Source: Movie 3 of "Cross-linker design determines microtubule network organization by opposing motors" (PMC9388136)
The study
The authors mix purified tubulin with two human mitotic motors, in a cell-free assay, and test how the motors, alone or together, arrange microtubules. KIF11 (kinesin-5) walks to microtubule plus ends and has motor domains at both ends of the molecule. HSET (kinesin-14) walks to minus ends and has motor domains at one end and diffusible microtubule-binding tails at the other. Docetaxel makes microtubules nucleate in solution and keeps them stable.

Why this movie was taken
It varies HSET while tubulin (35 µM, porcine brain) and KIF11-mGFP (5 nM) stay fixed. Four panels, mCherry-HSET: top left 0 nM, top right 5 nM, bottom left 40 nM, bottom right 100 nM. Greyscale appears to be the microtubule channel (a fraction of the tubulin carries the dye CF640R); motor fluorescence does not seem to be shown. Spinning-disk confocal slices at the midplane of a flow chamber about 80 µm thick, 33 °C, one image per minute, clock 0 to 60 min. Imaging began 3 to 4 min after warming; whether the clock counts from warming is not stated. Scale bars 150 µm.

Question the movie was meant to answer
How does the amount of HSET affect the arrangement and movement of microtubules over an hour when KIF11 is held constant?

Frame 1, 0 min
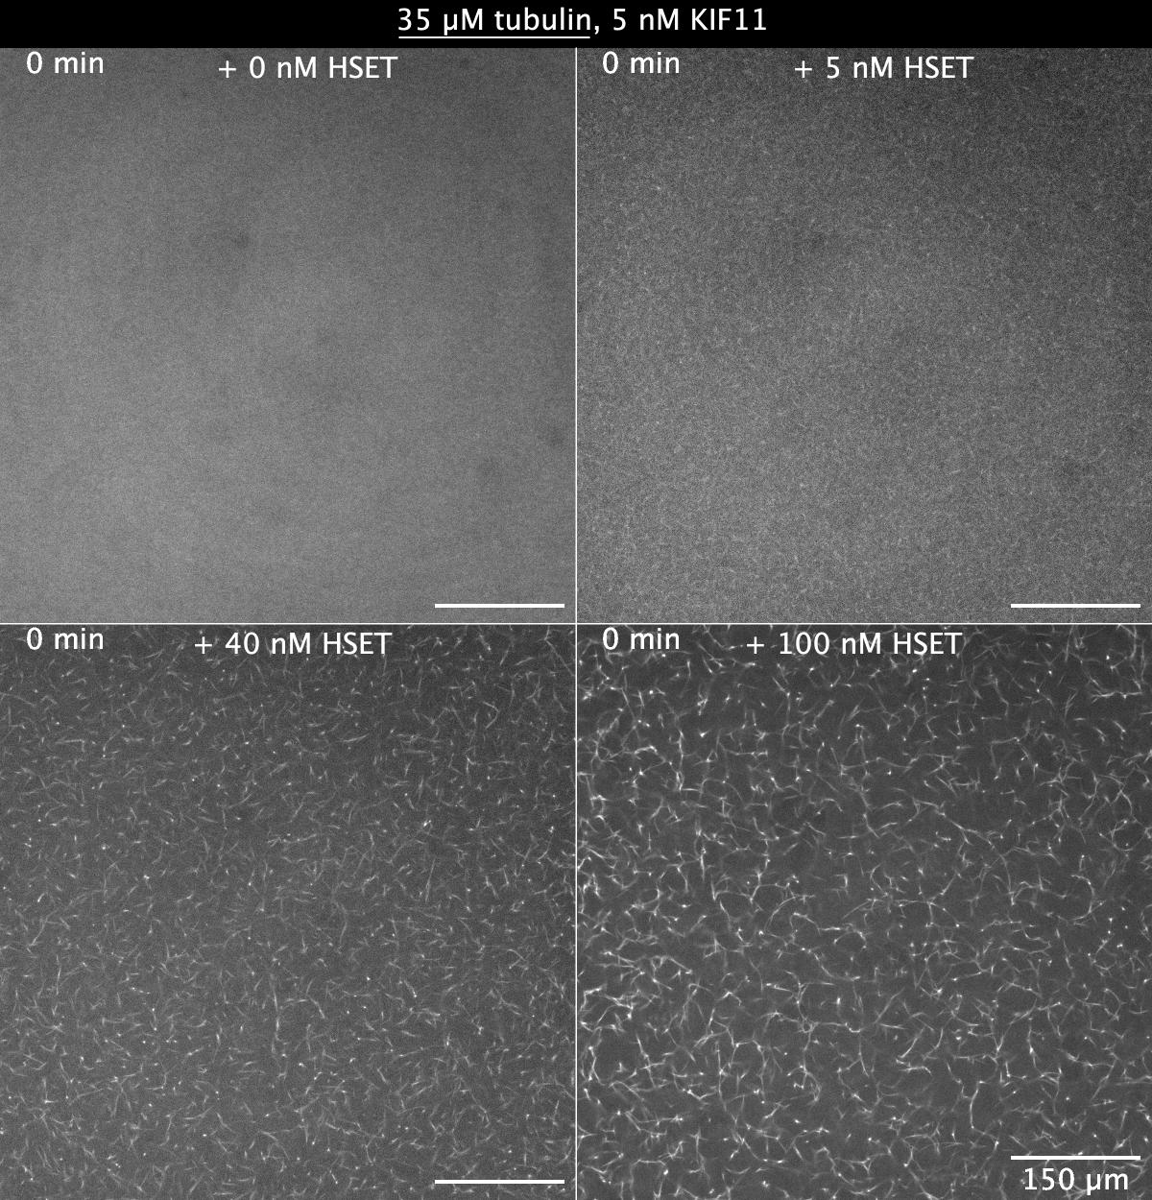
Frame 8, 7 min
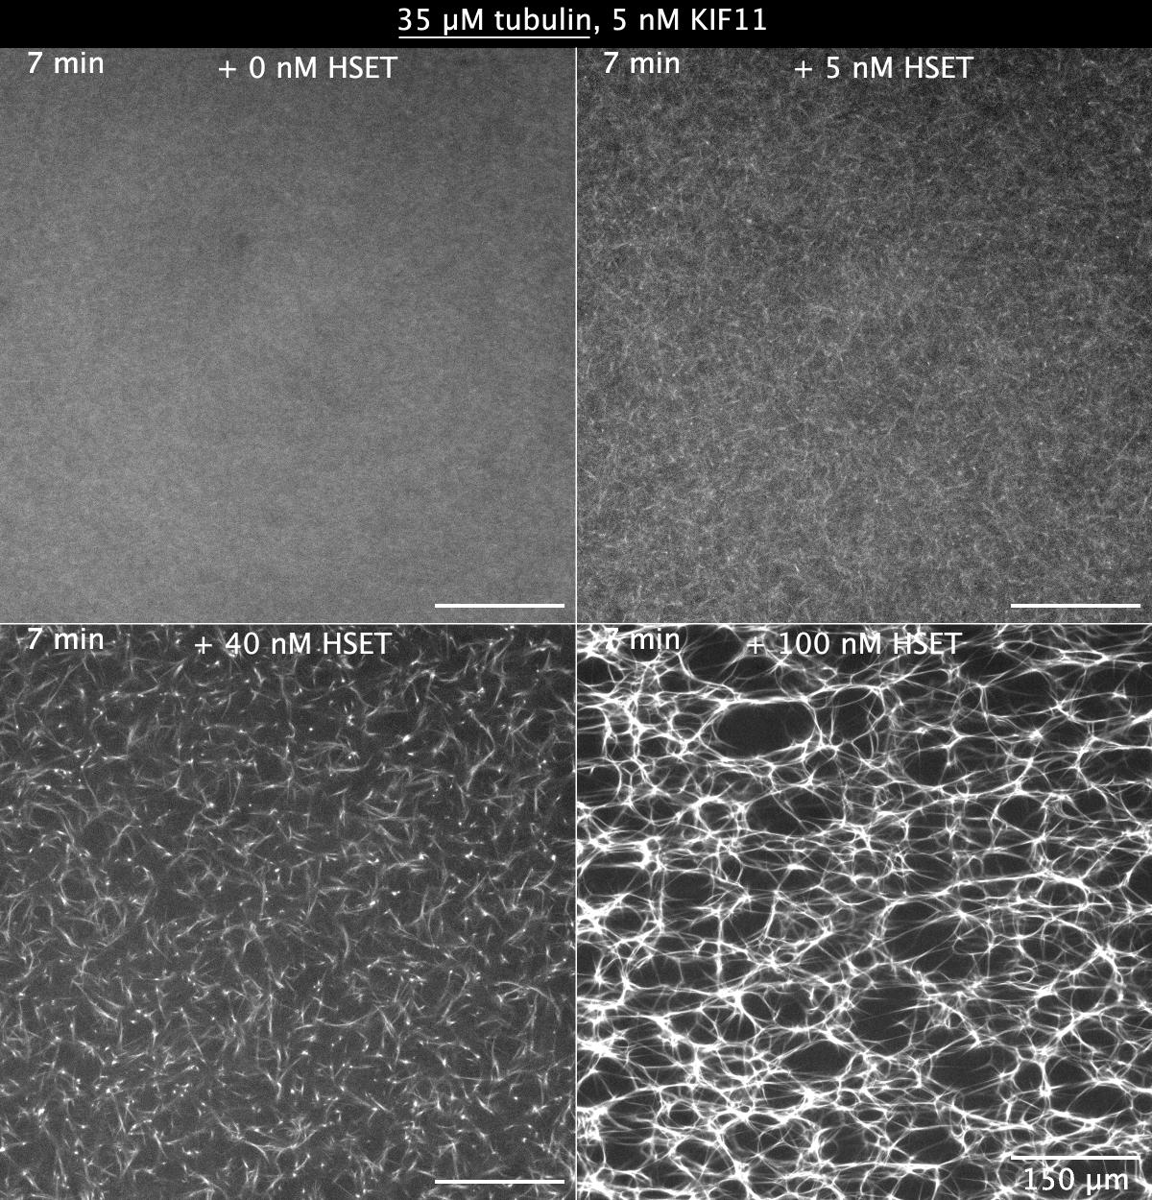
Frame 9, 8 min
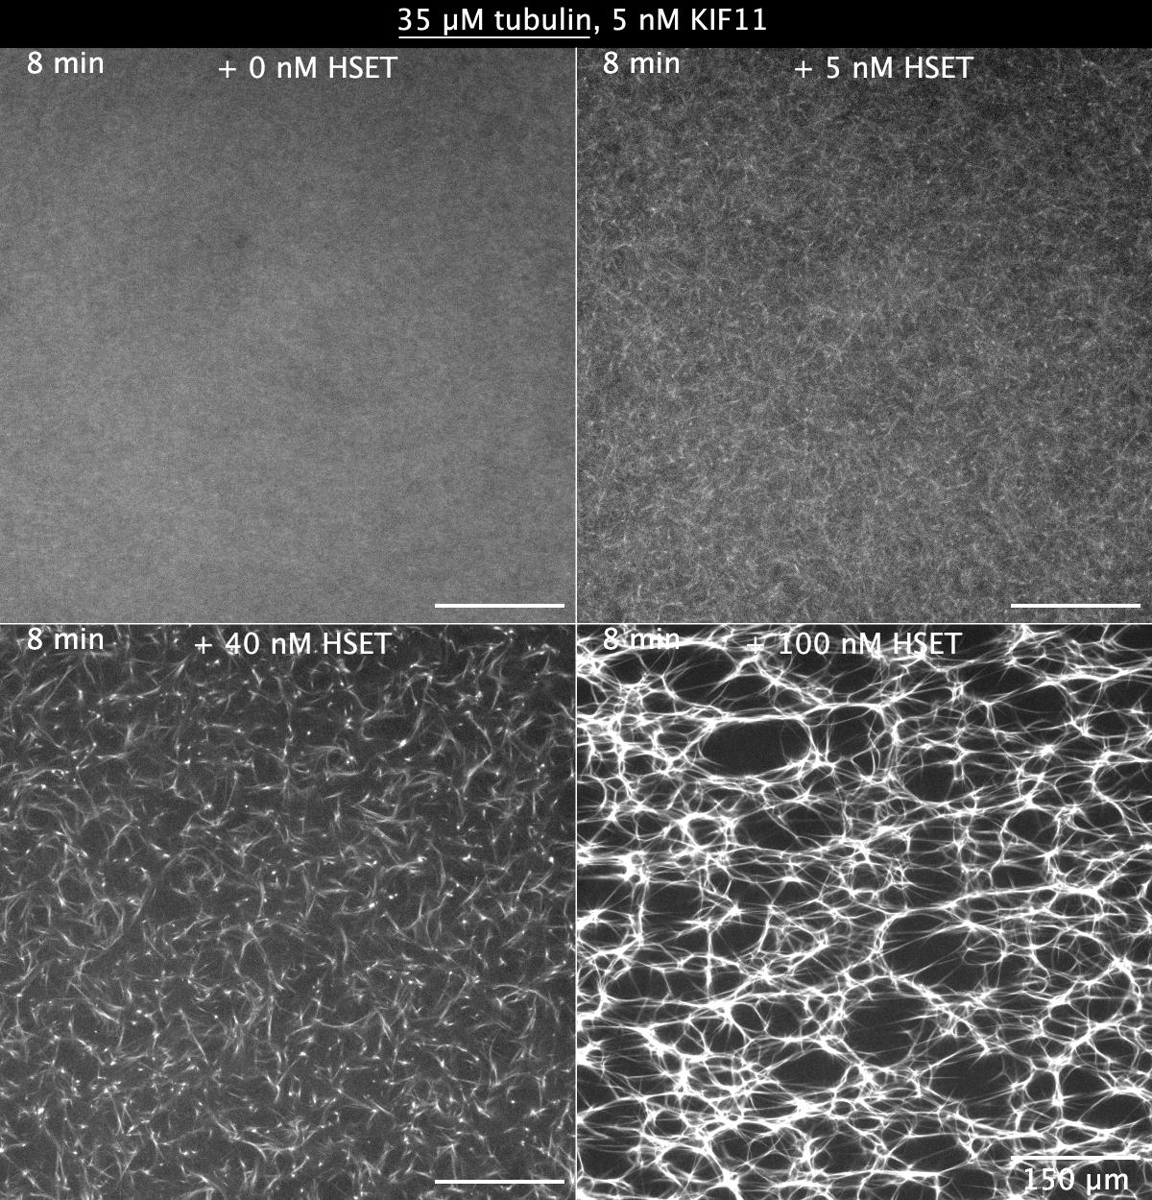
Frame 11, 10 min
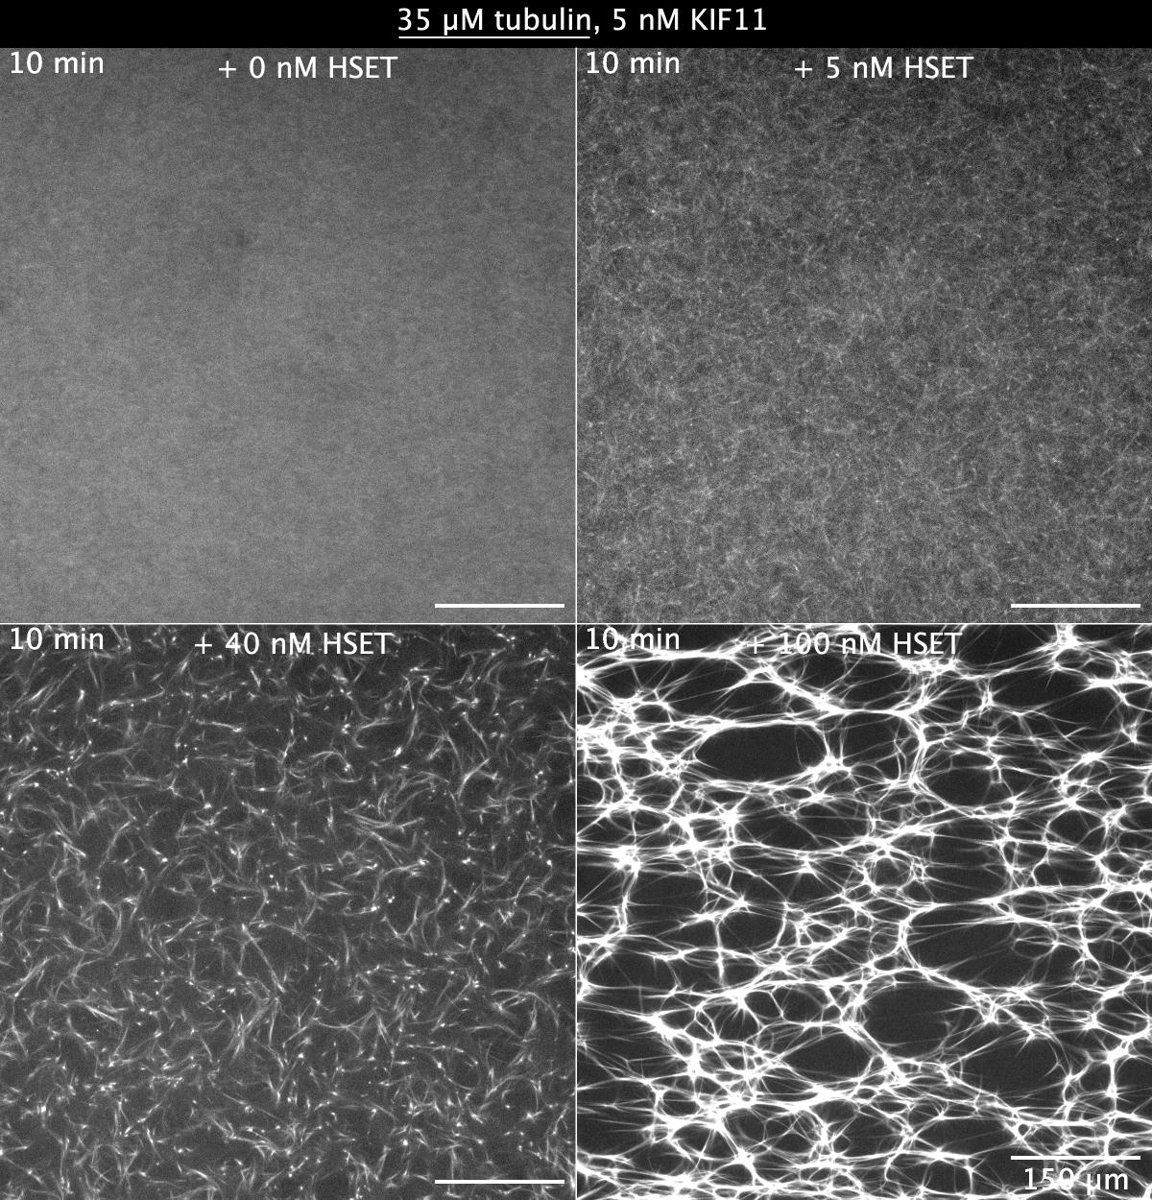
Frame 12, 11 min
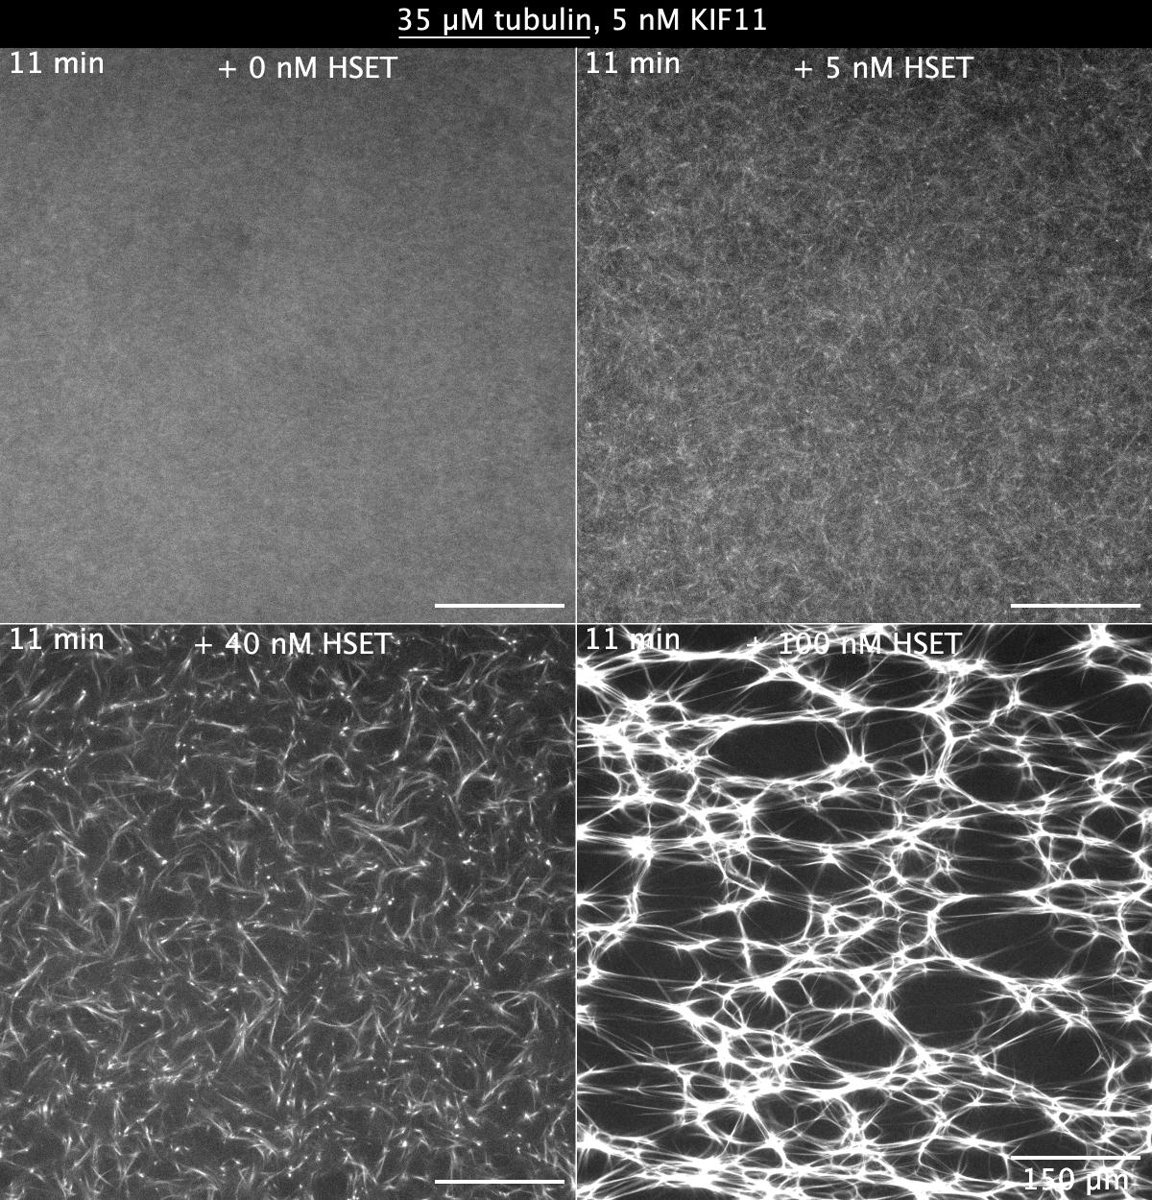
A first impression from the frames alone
The web first moves one way, splits into opposed motion, then reverses into a transport pulse close to 50 µm per minute: a possible tug-of-war between contracting masses outside the field. Seen: junctions move along one axis from the first minute, diverge at 8 min while the web stretches and narrows, then almost all travel the opposite way, fastest at about 13 min, with the mesh pattern preserved. Uniform drift cannot produce divergence plus narrowing. Established: single KIF11 or HSET sliding is far slower than this transport, so many sliding units in series or a distant pull are needed. Inference: two contracting masses compete across this part of the chamber and one wins once the web connects. Non-uniform chamber flow remains a serious rival.

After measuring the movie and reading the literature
Microtubule web stretches twofold, then slides away sideways
In one filmed chamber at the highest HSET dose, the microtubule web is stretched about twofold along one axis while its overall motion swings smoothly from leftward to a rightward pulse of about 47 µm per minute; drift alone cannot do this, but what pulls on the web was not filmed.

The cause of this motion cannot be tested here: no beads, no view outside the field, no replicate. What can be measured is the motion itself.

At 100 nM HSET the web first moves left at 12-22 µm/min, then a line of zero velocity enters from the right and crosses the field, and then everything moves right, peaking at 47 µm/min at clock 12-13 min. These stages are one process: steady stretching along image x plus a translation that reverses smoothly. By frame 17 the web is 2.2 times longer in x and 0.82 times as wide in y. The motion is not purely axial; transverse speed reaches 22 µm/min.

Drift cannot stretch a web. Panels with 0, 5 and 40 nM HSET stretch at 0.0043/min or less, against 0.084/min here. Yet the 0 nM panel moves about 11 µm/min early, so some translation may be passive.

The behaviour is uncommon. Of six contractile panels, two stretch coherently: this one and Movie 4 at 40 nM, where 0.03/min lasts about 20 min and fades as the field moves one way at up to 16 µm/min. Movie 1a separates patchily, and Movie 4 at 10 nM and both panels of Movie 2 show no sustained stretch. Only one panel shows the full reversal.

Sparse parts stretch more than dense parts, above matched controls in 7 of 7 and 4 of 4 pairs, and alignment follows the stretch. This fits a web under load better than bundles that lengthen from within, though local contraction of dense parts also gives unequal strain. Rising tubulin signal suggests collapse in depth (inference). Chamber geometry might set the axis, since fields lie at the chamber centre, but weakly strained non-contractile panels have a roughly similar axis, so a shared flow is possible. Two competing masses, release from one edge, and contraction-driven flow all remain open.

The paper reports contraction and later asters, showing 60 min for this condition; I found no stretch or reversal in its text or the figures opened or the supplement text. Boundary-steered contraction with alignment is known for actomyosin, and millimetre-scale contraction with tearing for microtubules. The speed needs no new motor property, since displacements add along a connected web (established reasoning). I judge it a new case of a known kind. Whole-chamber imaging with beads would separate web pulling from flow.

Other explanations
1. Chamber flow carrying the web: 20% as whole cause, about 50% as contributor to translation. For: the 0 nM panel moves about 9 px/min (11 µm/min) transversely at 3 min, decaying, with weak nearly area-neutral strain (x +0.004, y -0.004); its extension axis is 17-28 degrees from image x, and 1-6 and 7-27 degrees in the 5 and 40 nM panels. Against: about 20 times weaker; visible area in the 100 nM panel grows up to 0.069/min, unexpected for simple flow in a sealed rigid chamber; later timing in Movie 4. Flow driven by contraction itself is not excluded.

2. Attachment at two chamber edges with release or slip at one: about 25%, a form of external loading. For: strain axis within 14 degrees of image x in 3 contractile panels. Against: chamber orientation and edges unseen; the same approximate axis occurs in weakly strained non-contractile panels; Movie 2 has no sustained stretch on this axis.

3. Extensile KIF11 sliding in aligned bundles: 10%. For: KIF11 present; extension along and narrowing across bundles. Against: strain precedes alignment; bundles straight; extensile 40 nM panel at most 0.0034/min.

4. Stage drift, focus or tracking artefact: under 3% for stretch (synthetic and matched controls). Stage drift could add an unknown part of the translation.

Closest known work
Nearest: PMC5067607 (opened, passages), light-activated actomyosin: boundary force balance steers contraction, attachment along one axis gives alignment along it, boundary speed grows with contractile units in series, ruptures redefine boundaries. Left as new: the same kind of stretching in a kinesin web, with a zero-velocity line crossing the material and reversal, in one field.
PMC4764591 (opened, passages): Taxol microtubules in Xenopus extract contract over millimetres, can tear along their length, velocity rises with distance from the centre. Differs: dynein, convergent flow.
PMC9835929 (opened, passages): kinesin-4 networks; contraction yields nematic order; self-tearing at high density. No reversal in passages read.
PMC6198040 (opened, passages): same motors; tense or globally contracting networks; no such velocity map in passages read.
PMC6018151 (abstract only): contracting actomyosin sheets generate fluid flow.
PMC7082124 (abstract only): reversal of contractility in bundles, a different meaning.

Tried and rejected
Stage drift alone: rejected by strain. Sudden snap: not seen at 1-min sampling. Rank correlation of strain with density (-0.2 to -0.65): dropped, because uniform-stretch controls gave -0.40 to -0.49; replaced by strain gaps against matched controls. My earlier statement that all contractile fields stretch near image x: withdrawn; 3 of 6 do, one of them patchily, and Movie 2 does not. Results against the reading: Movie 4 10 nM shows no stretch; Movie 2 shows none sustained; non-contractile panels share a roughly similar weak axis; the 0 nM panel moves 11 µm/min. Lagrangian paths outside the field are extrapolated.

